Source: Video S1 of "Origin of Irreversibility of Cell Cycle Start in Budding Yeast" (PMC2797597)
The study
The authors rewire the G1 cyclin network of budding yeast, switch cyclin expression on and off by changing the medium in a microfluidic device, and follow single cells to test how Start responds.

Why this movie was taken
It belongs to a series varying the length of a cyclin pulse. The cln1 cln2 cln3 cells lack their own G1 cyclins and carry CLN2 under the MET3 promoter, which is off with methionine and on without it. Here the methionine-free pulse lasts 5 min; its exact place on the printed clock is not stated. Left: phase contrast. Right: fluorescence, with Whi5-GFP (green), a repressor whose move from nucleus to cytoplasm is used as the reporter of Start, and Cdc10-YFP (false-coloured red), a bud neck marker. Outlines are cell contours, coloured by the authors according to each cell's response; white marks dead cells. The bottom bar is not explained. One frame every 3 min, printed clock 510 to 600 min. Scale bar 5 µm.

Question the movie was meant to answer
How do individual cells respond to a short Cln2 pulse, in Whi5 location and in budding, and do they all respond alike?

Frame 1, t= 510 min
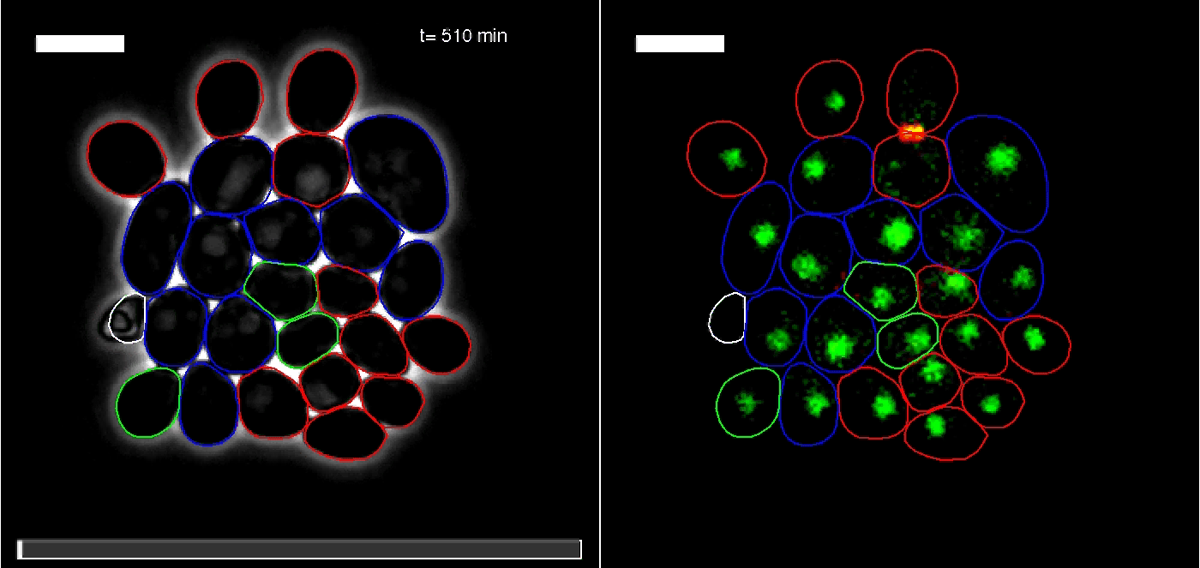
These budding yeast cells are held before Start, the commitment step in late G1. In wild-type cells, Cln3-Cdk1 begins phosphorylating Whi5, which relieves repression of the transcription factor SBF. SBF then drives CLN1 and CLN2, whose products expel more Whi5 from the nucleus in a positive feedback loop and promote budding, for which septins such as Cdc10 assemble at the bud site. In these cln1 cln2 cln3 cells that loop is cut, so G1 cyclin comes only from MET3-driven CLN2. A 5 min pulse therefore asks whether a brief dose of Cln2 can carry a cell through, or whether Whi5 leaves only partly and returns.

Almost every living cell now looks arrested in G1: Whi5 is concentrated in one nuclear patch, and the cells are unbudded with no clear septin ring. The exception is a pair joined by a strong Cdc10 band, with Whi5 dispersed in both halves. This is probably a mother and large bud that passed Start earlier and have not yet left mitosis. The dead cell has no Whi5 signal. The arrested cells differ widely in size, probably because growth continues without division, and this could make their responses differ. The contour classes reflect responses scored by the authors, and nothing yet separates them by Whi5 location.

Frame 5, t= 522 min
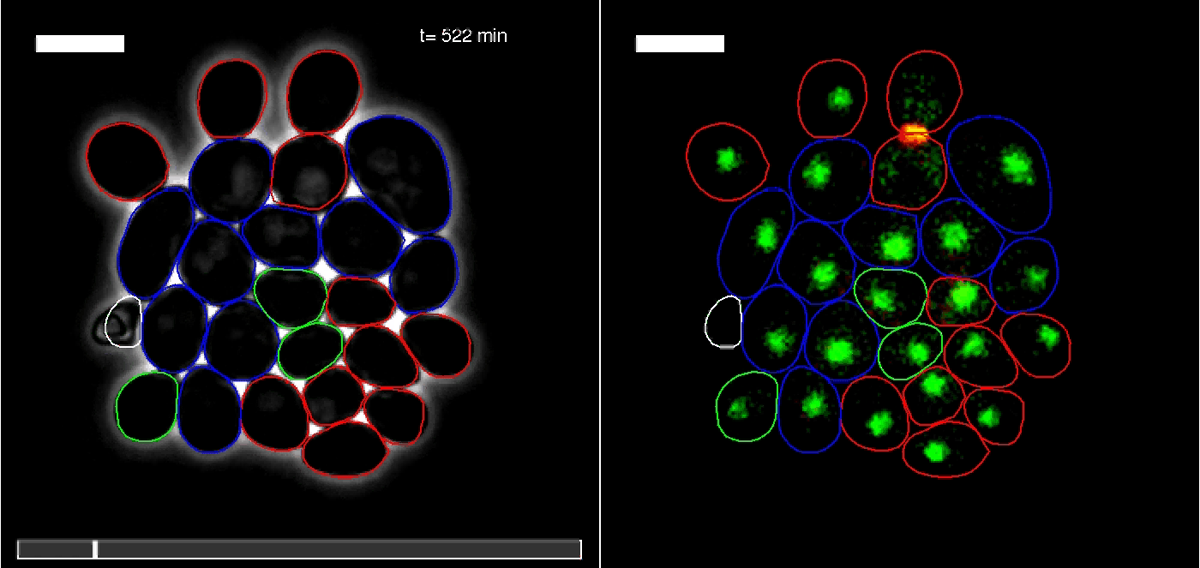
The arrested cells are still held before Start. Over these 12 min, Whi5 stays concentrated in the nucleus of every unbudded living cell, and none of them forms a clear septin ring or bud. Small changes in the brightness and outline of the Whi5 patch come and go between frames, so they don't count as export. Whatever Cln2 these cells contain is evidently not yet enough to drive sustained loss of nuclear Whi5. Either the pulse hasn't arrived, or the cells are in the lag while MET3-driven CLN2 is transcribed, translated and builds up Cdk1 activity; without the pulse time, these can't be told apart.

The joined pair also holds its state, with Whi5 dispersed in both halves and strong Cdc10 at the neck. Whi5 normally re-enters nuclei at mitotic exit, when Cdk activity falls and it is dephosphorylated, so this pair has probably not reached that point. The response classes still don't differ in Whi5 location.

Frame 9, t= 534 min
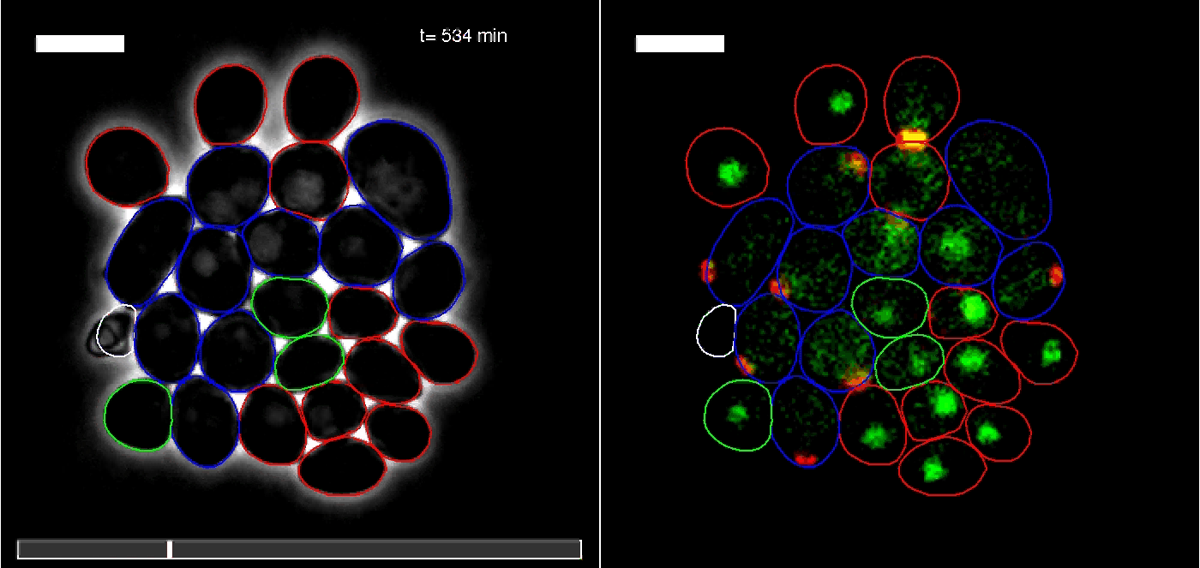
The Cln2 pulse has now acted, and the cells split into three responses that match all but one of the contours. In nine blue-outlined cells, Whi5 begins leaving the nucleus at about 525 min and is dispersed in most by 528 to 531 min. In the same study's movie of a pulse with a stated start, export began about 12 to 15 min after the pulse started, so this pulse probably began near 510 min. Cdc10 patches appear from 531 min and mark eight of the blue-outlined cells by 534 min. Septins thus gather at a presumptive bud site within about 6 to 9 min of the first export, as expected if Cln2-Cdk1 drives both Whi5 phosphorylation and polarity. The largest cell exports slightly later and has no patch yet. The tenth blue-outlined cell, beside it, keeps a clear nuclear patch throughout, with at most a little more Whi5 in its cytoplasm, so it has not yet passed Start.

The three green-outlined cells export Whi5, at least one of them completely, but nuclear patches are re-forming by 534 min without septins. Cln2 is short-lived, with a half-life of about 10 min (PMC5221467), so Cdk1 activity probably fell and phosphatases restored Whi5, with no endogenous CLN1/2 to sustain export. Whi5 never clearly leaves the red-outlined arrested cells, perhaps because they made less Cln2. Many are small, but not all, so size alone is an incomplete explanation.

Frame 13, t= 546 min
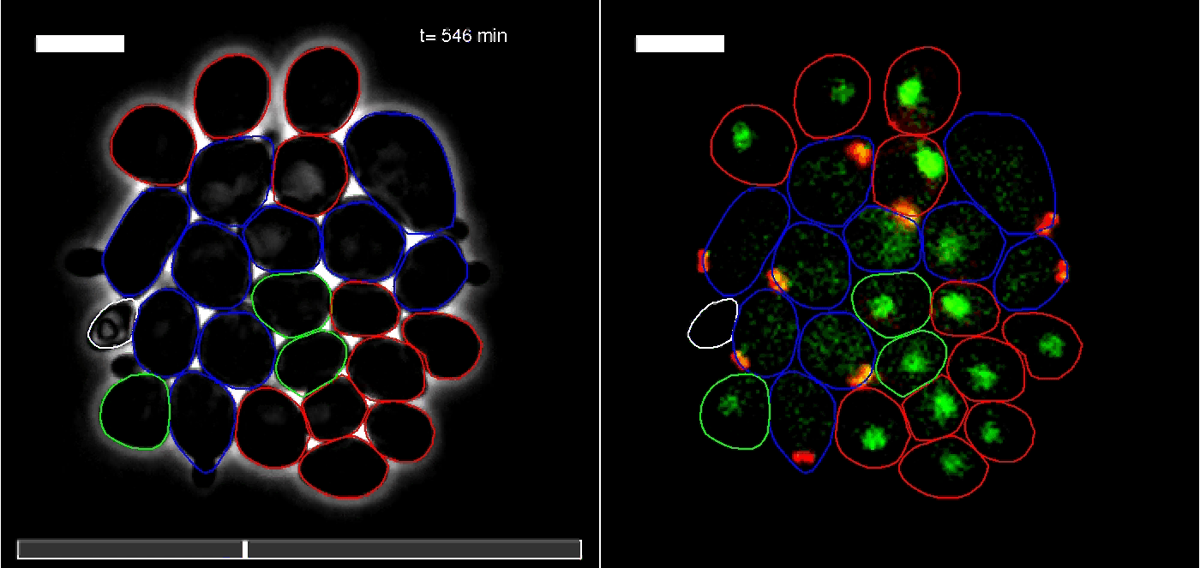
The responding cells now turn Start into bud growth, while the transient responders slip back. In nine of the ten blue-outlined cells Whi5 stays dispersed. The largest cell gains its Cdc10 patch by 537 min, and small buds push out beyond the septins from about 537 to 540 min, with at least five clear by 546 min. The green-outlined cells have re-formed nuclear Whi5 patches without septins, so Cln2 has probably fallen, at least in them. In the budding cells, leftover Cln2 may still help keep Whi5 out, but B-type cyclin-Cdk1, made once SBF and MBF were active, probably takes over as it decays. The same study's movie of cells in which stable Sic1 blocks B-type cyclin-Cdk1 fits this: there, Whi5 returns to most mother nuclei without division, from about 45 min after export that followed a longer pulse. The tenth blue-outlined cell keeps a diffuse nuclear Whi5 patch and shows no clear septin site.

The red-outlined pair exits mitosis: Whi5 floods back into both nuclei by 537 min, and the Cdc10 band at their neck fades by 540 min, as expected around cytokinesis. Having been past Start when the pulse acted, they are not failed responders like the arrested red-outlined cells, which still keep Whi5 nuclear.

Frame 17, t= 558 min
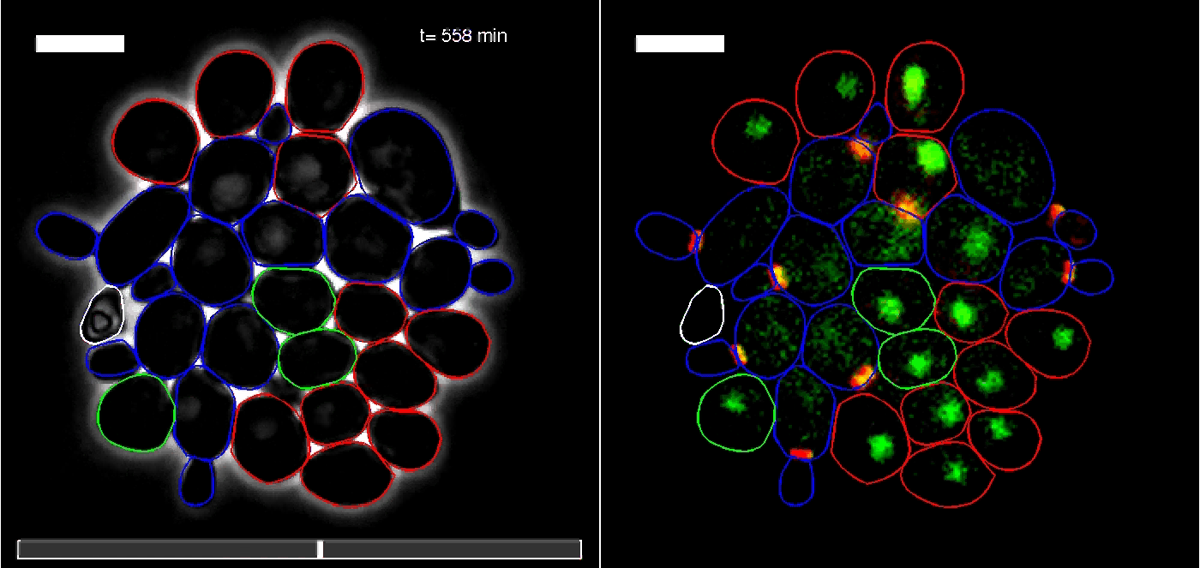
The committed cells are channelling growth into their buds, although the cells that took back Whi5 suggest that the Cln2 drive has faded. In nine of the ten blue-outlined cells Whi5 stays dispersed about 30 min after export. Seven of them now have distinct buds, the longest growing from roughly 2 to 3.5 µm since 546 min, while most of these mothers scarcely enlarge and arrested neighbours continue to. In several the Cdc10 patch has become a narrow band at the neck. Actin-guided secretion probably feeds this bud growth, with B-type cyclin-Cdk1 probably keeping Whi5 out.

The tenth blue-outlined cell still holds Whi5 in its nucleus and lacks a clear septin site. Its patch looks stronger at 552 to 555 min but falls back by 558 min, so this is a fluctuation and not a response; so far it behaves like a non-responder, and its contour may reflect a later outcome. In the green-outlined cells Whi5 remains nuclear, and one loses its residual cytoplasmic haze, so their response has reversed without budding. The pair that left mitosis also keeps Whi5 nuclear, as expected for G1 cells born without their own G1 cyclins after the pulse has faded. The other red-outlined cells remain arrested.

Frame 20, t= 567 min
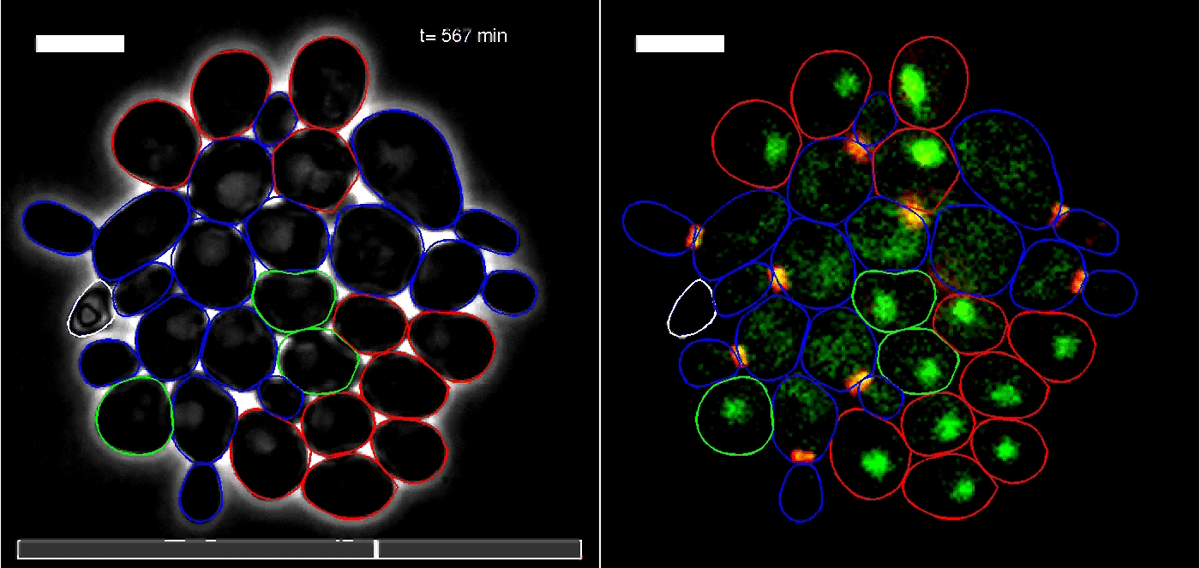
The tenth blue-outlined cell now leaves the pre-Start state, long after its neighbours. Its nuclear Whi5 patch weakens by 561 min and is dispersed from 564 min, more than 30 min after most of them exported Whi5; this is its first clear exit. Cdc10 at its edge is only a faint haze at 567 min, too weak to call a bud site. Because Cln2 is short-lived, the pulse alone is unlikely to act so late. Weak SBF/MBF activation may have let B-type cyclins build up slowly until Cdk1 expelled Whi5, though leaky MET3-CLN2 expression could also contribute. The cell has also grown, its outlined area rising by about a third since 510 min, which may have helped it reach the threshold.

The other nine blue-outlined cells keep Whi5 dispersed. An eighth clear bud has emerged by 561 min in the crowded interior, and the longest now exceeds 4 µm. Green- and red-outlined cells keep Whi5 nuclear and remain unbudded.

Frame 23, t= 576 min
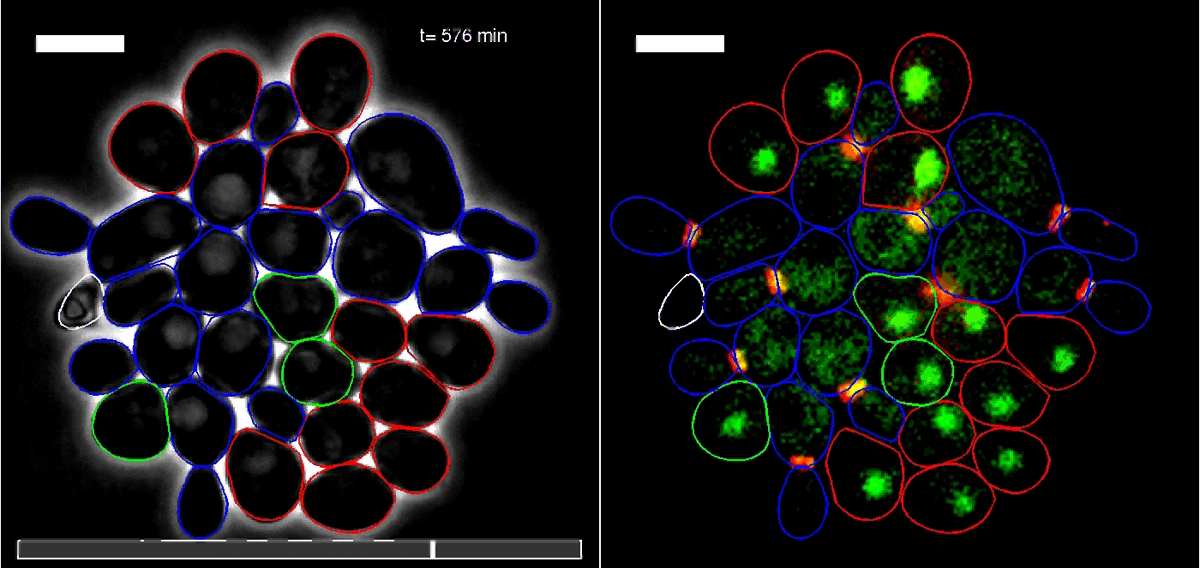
The late-responding cell now begins building a bud site, which supports its delayed Whi5 exit as genuine commitment. With Whi5 still dispersed, its faint Cdc10 haze becomes a distinct patch by 570 min and intensifies through 576 min, although no bud is visible. Septins thus become clear about 6 min after Whi5 dispersed, much as in its prompt neighbours, so its delay lay mainly before export rather than in polarity downstream. Probably its Cdk1 activity stayed below threshold until growth, leaky cyclin or slow feedback tipped it over.

The ninth prompt responder, wedged in the interior, shows a small bud beside its Cdc10 patch, hinted at by 570 min and clear by 573 min. Neighbours may have slowed its outgrowth or hidden an earlier bud. Other buds keep enlarging, the longest nearing 5 µm, and their mothers keep Whi5 dispersed, giving no sign of mitotic exit. Green- and red-outlined cells stay unbudded with nuclear Whi5, so late commitment is not general.

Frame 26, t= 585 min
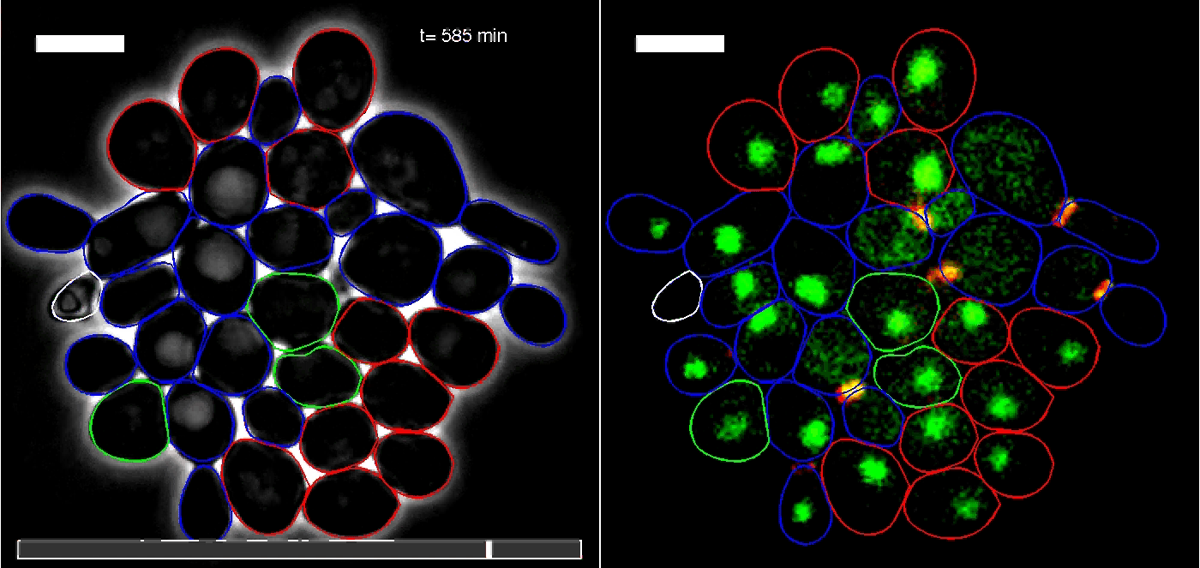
The committed cells now begin completing the cycle that the brief Cln2 pulse started. Five of the nine budded pairs exit mitosis: Whi5 returns to the nuclei of mother and bud together, in three pairs by 579 min and in two more from 582 min, roughly 50 min after export. A Whi5 patch in each bud indicates that it has received its own nucleus. The switch takes only about 3 to 6 min, probably because mitotic cyclins are destroyed while Cdc14 phosphatase strips Cdk phosphates from Whi5. Cdc10 then fades from these necks, usually within about 3 min, leaving at most a trace in the last pair, as expected around cytokinesis.

The other four pairs, including the largest mother, keep Whi5 dispersed and Cdc10 at the neck, so timing varies after commitment too. The late responder also keeps Whi5 dispersed; its Cdc10 patch tightens, and a tiny bud may be emerging, though this is uncertain. Green- and red-outlined cells remain unbudded with nuclear Whi5.

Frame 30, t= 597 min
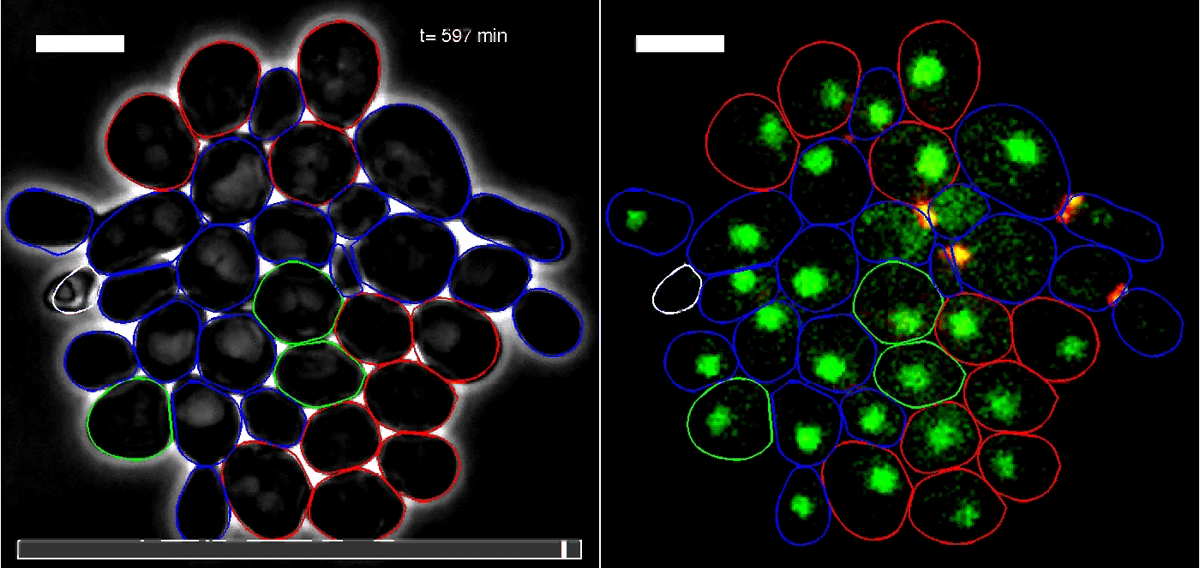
Two more committed pairs leave mitosis, while the late responder finally buds. In the lower interior pair, Whi5 returns to the nuclei of mother and bud at 588 min and concentrates further by 591 min, as Cdc10 at their neck falls to a trace. The largest mother follows between 594 and 597 min, roughly an hour after export. Its bud shows only faint Whi5 near the neck and Cdc10 persists there, so cytokinesis has probably not finished. Two of the nine prompt pairs still keep Whi5 dispersed and Cdc10 at the neck.

The late responder's small bud is visible by 588 min and clear by 591 min, some 20 min after its septin patch, confirming full commitment, though crowding may have slowed or hidden outgrowth.

Divided cells hold Whi5 nuclear without new septin sites, as expected without G1 cyclins. Green- and red-outlined cells remain unbudded. One brief pulse was thus followed by one cycle, a reversed Whi5 exit or no clear response, depending on the cell.

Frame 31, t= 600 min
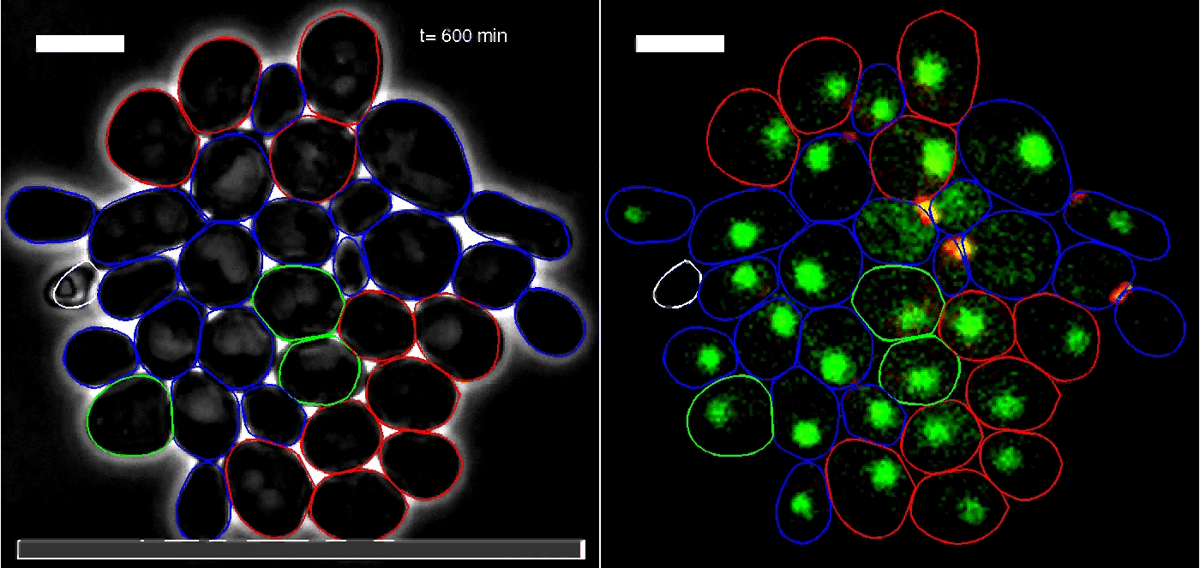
The largest committed cell now finishes the cycle that the pulse began. Its mother nucleus had already regained Whi5 by 597 min; now the bud also gathers Whi5 into a distinct patch, while the Cdc10 band at their neck collapses to a trace within this 3 min step. That sequence fits falling mitotic Cdk activity followed by septin disassembly around cytokinesis, although cell separation itself isn't resolved. The bud's patch may have appeared later because its nucleus reimported Whi5 more slowly, or because it lay out of focus.

Seven of the nine prompt pairs have now exited mitosis. The other two keep Whi5 dispersed and Cdc10 at the neck, as does the late responder, whose bud looks slightly wider. Green- and red-outlined cells stay unbudded with nuclear Whi5, although most arrested cells have grown about 1.5- to 2-fold in outlined area since 510 min and are now as large as many committed cells were when the pulse acted. Growth alone therefore doesn't release them once the cyclin is gone. The cells did not respond alike: a short Cln2 pulse triggered commitment in some, a reversible Whi5 exit in others and no clear exit in the rest, probably depending on whether Cdk activity rose enough to sustain itself after Cln2 fell.

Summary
These cells lack their own G1 cyclins, so they wait before Start with Whi5 repressing SBF until MET3-driven Cln2 is supplied. At 510 min almost all were unbudded with nuclear Whi5; one joined pair was already past Start. From about 525 min Whi5 left the nucleus in nine of the ten blue-outlined cells, and Cdc10 patches appeared from 531 min. Buds followed from about 537 to 540 min. These nine cells budded while keeping Whi5 dispersed long after the reversing cells had regained it, probably through B-type cyclin-Cdk1 as Cln2 decayed. The three green-outlined cells re-formed nuclear Whi5 from 534 min and never budded. Nine red-outlined cells showed no clear exit but kept growing; the joined pair finished mitosis around 537 min. The tenth blue-outlined cell kept Whi5 nuclear through the main response, expelled it by 564 min, and budded by 588 to 591 min. From 579 min, mothers and buds regained Whi5 as neck Cdc10 faded, and seven of nine prompt pairs had done so by 600 min. They stayed unbudded to the end of the movie.

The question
The cells did not respond alike. Of 22 living cells that began before Start, ten committed and budded, one of them late; three moved Whi5 out, took it back and stayed unbudded; nine showed no clear exit. Frames at 525 to 534 min show the split, 546 to 567 min show that dispersed Whi5 accompanied budding, and 600 min shows the outcomes still distinct. Whi5 exit alone therefore didn't guarantee budding. The movie answers the descriptive question clearly for this colony, but not why cells differ: Cln2 levels and Cdk activity are unseen, and outlines were assigned with the outcomes known. Pulse timing isn't shown either, although the 12 to 15 min lag in the same study's timed-pulse movie suggests a start near 510 min.

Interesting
1. One cell held Whi5 in its nucleus through the pulse response, then expelled it over 30 min after most others, having grown by about a third in outlined area. Cdk activity may have crept to threshold while B-type cyclins accumulated; growth or leaky CLN2 are alternatives. The sequence is clear, but it is one cell. Follow an SBF/MBF reporter and Cln2 in such cells, and repeat without CLB5/6 and without a pulse.

2. The largest cells committed, while many non-responders and the reversing cells were smaller, though sizes overlap. Arrested cells later grew as large as many committed cells had been at the pulse, yet stayed before Start, so size probably matters only while cyclin is present. Larger cells may make more Cln2 or carry more dilute Whi5, although Whi5 dilution is disputed (PMC9284753). Confidence is moderate, since kinship and position are confounded. Measure volume, Whi5 concentration and Cln2 per cell across many colonies, give a second pulse after growth, and vary WHI5 dosage.

3. Whi5 return, marking mitotic exit, ranged from 579 min to beyond 600 min among cells that exported Whi5 within minutes of each other. Variation therefore also arises after Start, perhaps from bud growth, spindle positioning or a checkpoint. The spread is clear, its cause unknown. Add spindle and Clb2 markers, and compare with SWE1 or spindle-checkpoint deletions.

